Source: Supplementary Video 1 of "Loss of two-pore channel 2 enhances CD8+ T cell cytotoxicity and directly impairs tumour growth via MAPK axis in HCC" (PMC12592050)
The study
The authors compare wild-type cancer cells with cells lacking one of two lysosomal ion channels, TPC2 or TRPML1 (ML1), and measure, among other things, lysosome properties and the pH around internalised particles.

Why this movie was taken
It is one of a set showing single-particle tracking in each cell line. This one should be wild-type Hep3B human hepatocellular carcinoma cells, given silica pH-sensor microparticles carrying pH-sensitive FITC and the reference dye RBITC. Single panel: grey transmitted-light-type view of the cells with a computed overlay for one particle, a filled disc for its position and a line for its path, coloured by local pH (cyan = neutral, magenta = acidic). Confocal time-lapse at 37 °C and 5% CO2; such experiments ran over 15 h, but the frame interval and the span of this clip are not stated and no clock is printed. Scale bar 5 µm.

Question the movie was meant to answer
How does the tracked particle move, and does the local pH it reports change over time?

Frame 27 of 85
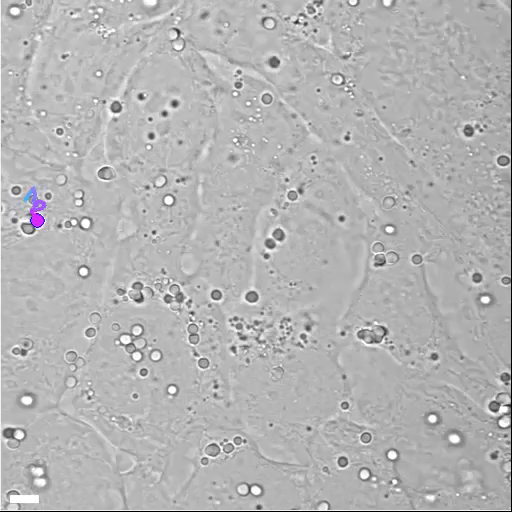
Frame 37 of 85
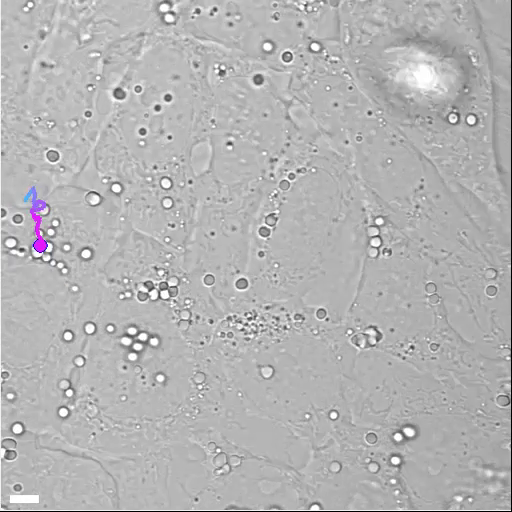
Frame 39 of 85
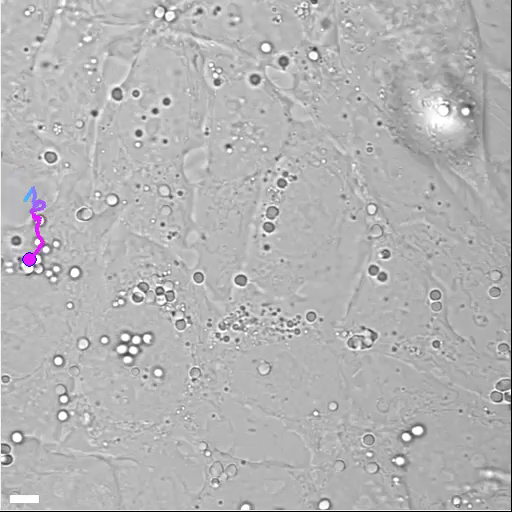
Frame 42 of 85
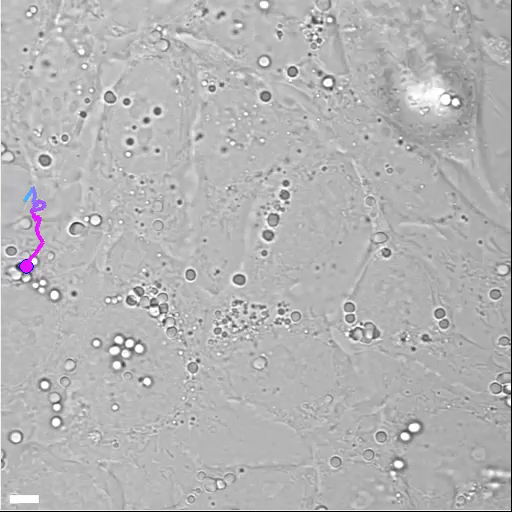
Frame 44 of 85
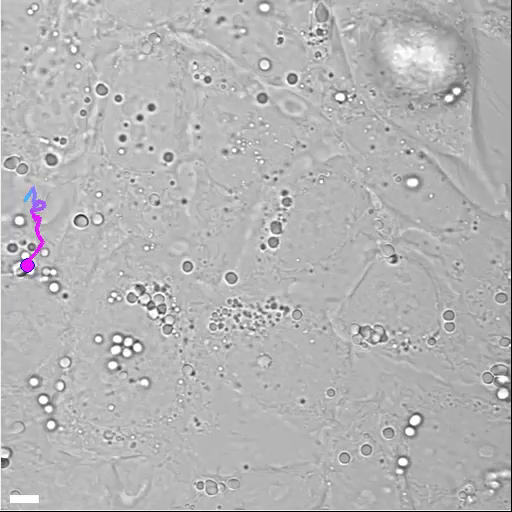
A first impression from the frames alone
Beads collect over a nucleus, pack into an ordered array for tens of frames, and break up as the cell probably enters mitosis. Seen: about five to seven beads gather over one nucleus, change from a loose group (20-34) to a column (48-53) and a compact double row (56-61), and mostly stay bright while beads in the adjacent perinuclear cluster look darker, which suggests that they sit higher. They do not join that cluster, a short distance away, until frames 65-73, when the nuclear outline is lost, the array bends and splits, and its beads line up along the cell edge. Known: mitotic entry reorganises cortical actin, microtubules and the nuclear envelope. Inference: a supranuclear structure such as an actin cap, or the nuclear dome itself, may hold beads apart from the normal inward traffic until mitosis removes it. The beads may still be on the surface, so they could also be late or incomplete uptake events. Bead-to-bead packing and a focus change are simpler alternatives.

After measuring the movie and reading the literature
Beads parked over a nucleus scatter at mitosis
In one cancer cell, beads that had settled over the nucleus stayed grouped for roughly two hours and broke up as that cell entered division, but two similar bead groups in other movies also moved or opened without division.

First, the limits. The test that would decide the mechanism, whether these beads were inside the cell and acidic and at what height, cannot be run from this movie, and the available comparison goes against a mitosis-specific release: 2 of 2 comparable bead groups in other movies moved or opened without division. The full sequence appears in 1 cell and in 0 of 5 other movies opened.

The event itself is real. In this bead-laden cell, several beads appear as blurred discs over the nuclear area at frames 12-15 and sharpen into place by 20, so they settled from above. They stay grouped until about frame 66. Packing changes from clump to column to double row, while neighbour spacing stays at 10-12 px, about 1.5 µm. The order is ordinary contact packing.

The array lies at a different optical level from the perinuclear beads in most frames: brighter by a wide margin in 11 of 14 sampled frames, but nearly equal at frame 28 and close at 31 when focus shifted. That it lies higher is inferred. The group was not pinned either: its centroid wandered by some 40 px along with cell movement that I did not subtract.

Mitosis, which the reader called probable, is clear. Texture in a nuclear patch jumps between 62 and 64 (with one later dip, frame 76) while a control patch does not rise. A plate, separation, furrow and two daughters follow at 74-85. The array opens at 64-66, beads blur at 67-69, and by 70-73 some have joined the cluster and others line the cell edge. No focus jump coincides. At about 2.9 min per frame, inferred from the paper's axes, the array lasted about two hours; at the stated 2 min, about one and a half.

Passive displacement as the cell contracts and its nuclear dome vanishes is the simplest cause, but it is untested. A retaining actin cap is not needed: in Video 5 an array at a nuclear edge moves off in an interphase cell, and in Video 2 a clump opens without division. A bead pair does stay over an interphase nucleus for about 50 frames, so residence there recurs. The other division examined closely had no array.

The passages, Fig. 1 and legends I read do not report this; the Fig. S1 images went unviewed. The nearest opened works are a sensor study without observed divisions and a review of endolysosomes in mitosis. The new part is a single well-seen case. The authors' z-stacks and FITC/RBITC ratios could settle bead height and pH.

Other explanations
(1) A supranuclear barrier (actin cap or nuclear dome) actively holds internalised beads until mitosis removes it: 0.1. For: long residence and timing here; a bead pair stays over an interphase nucleus for about 50 frames. Against: no actin or membrane label; 2 of 2 comparable groups rearranged without mitosis.
(2) Beads were extracellular or half-engulfed and were taken up or displaced at rounding: 0.15. For: they landed from above and stayed at another level. Against: the paper's tracked beads acidify within about 1-2.5 h, but no pH is shown for these beads.
(3) Coincidence: array break-up happens in interphase too and merely fell at mitosis here: 0.12. For: the 2 of 2 interphase cases. Against: the timing within about 2 frames.
(4) Focus or projection artefact: 0.03. Against: no focus jump at 64-66 and lateral rearrangement.

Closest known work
Opened, passages only: PMC9052195, nearest method: silica FITC/RBITC sensors tracked in breast cancer cells; says cellular division was not observed on its timescale; no supranuclear array in the passages read. PMC8414588, nearest biology: review; lysosomes rewire in early mitosis and endolysosomes are partitioned in an ordered yet imprecise way; no micrometre beads in the passages read. Not opened, abstracts only: PMC6163544, RAB5 vesicles at spindle poles at mitotic onset; PMC3344930 and PMC5974301, actin cap. Left as new: one cell in which a bead group over the nucleus breaks up at mitosis. Eight searches (28-31, 33-36) gave no direct precedent.

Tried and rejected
Focus jump or drift as the cause of break-up: rejected. Fixed crystal-like array: rejected, packing changes at constant contact spacing. Inward transport as origin: not supported. Dark dots over an upper interphase nucleus persist through frames 1-85, but most are smaller and at the opposite focus, so not a matched control. Array-bead pH: no overlay, unreadable. Video 3 clumps: position unclear, not counted. Not run, no calls left: nuclear segmentation, single-bead tracks through 64-73, Fig. S1 images, Video 6.

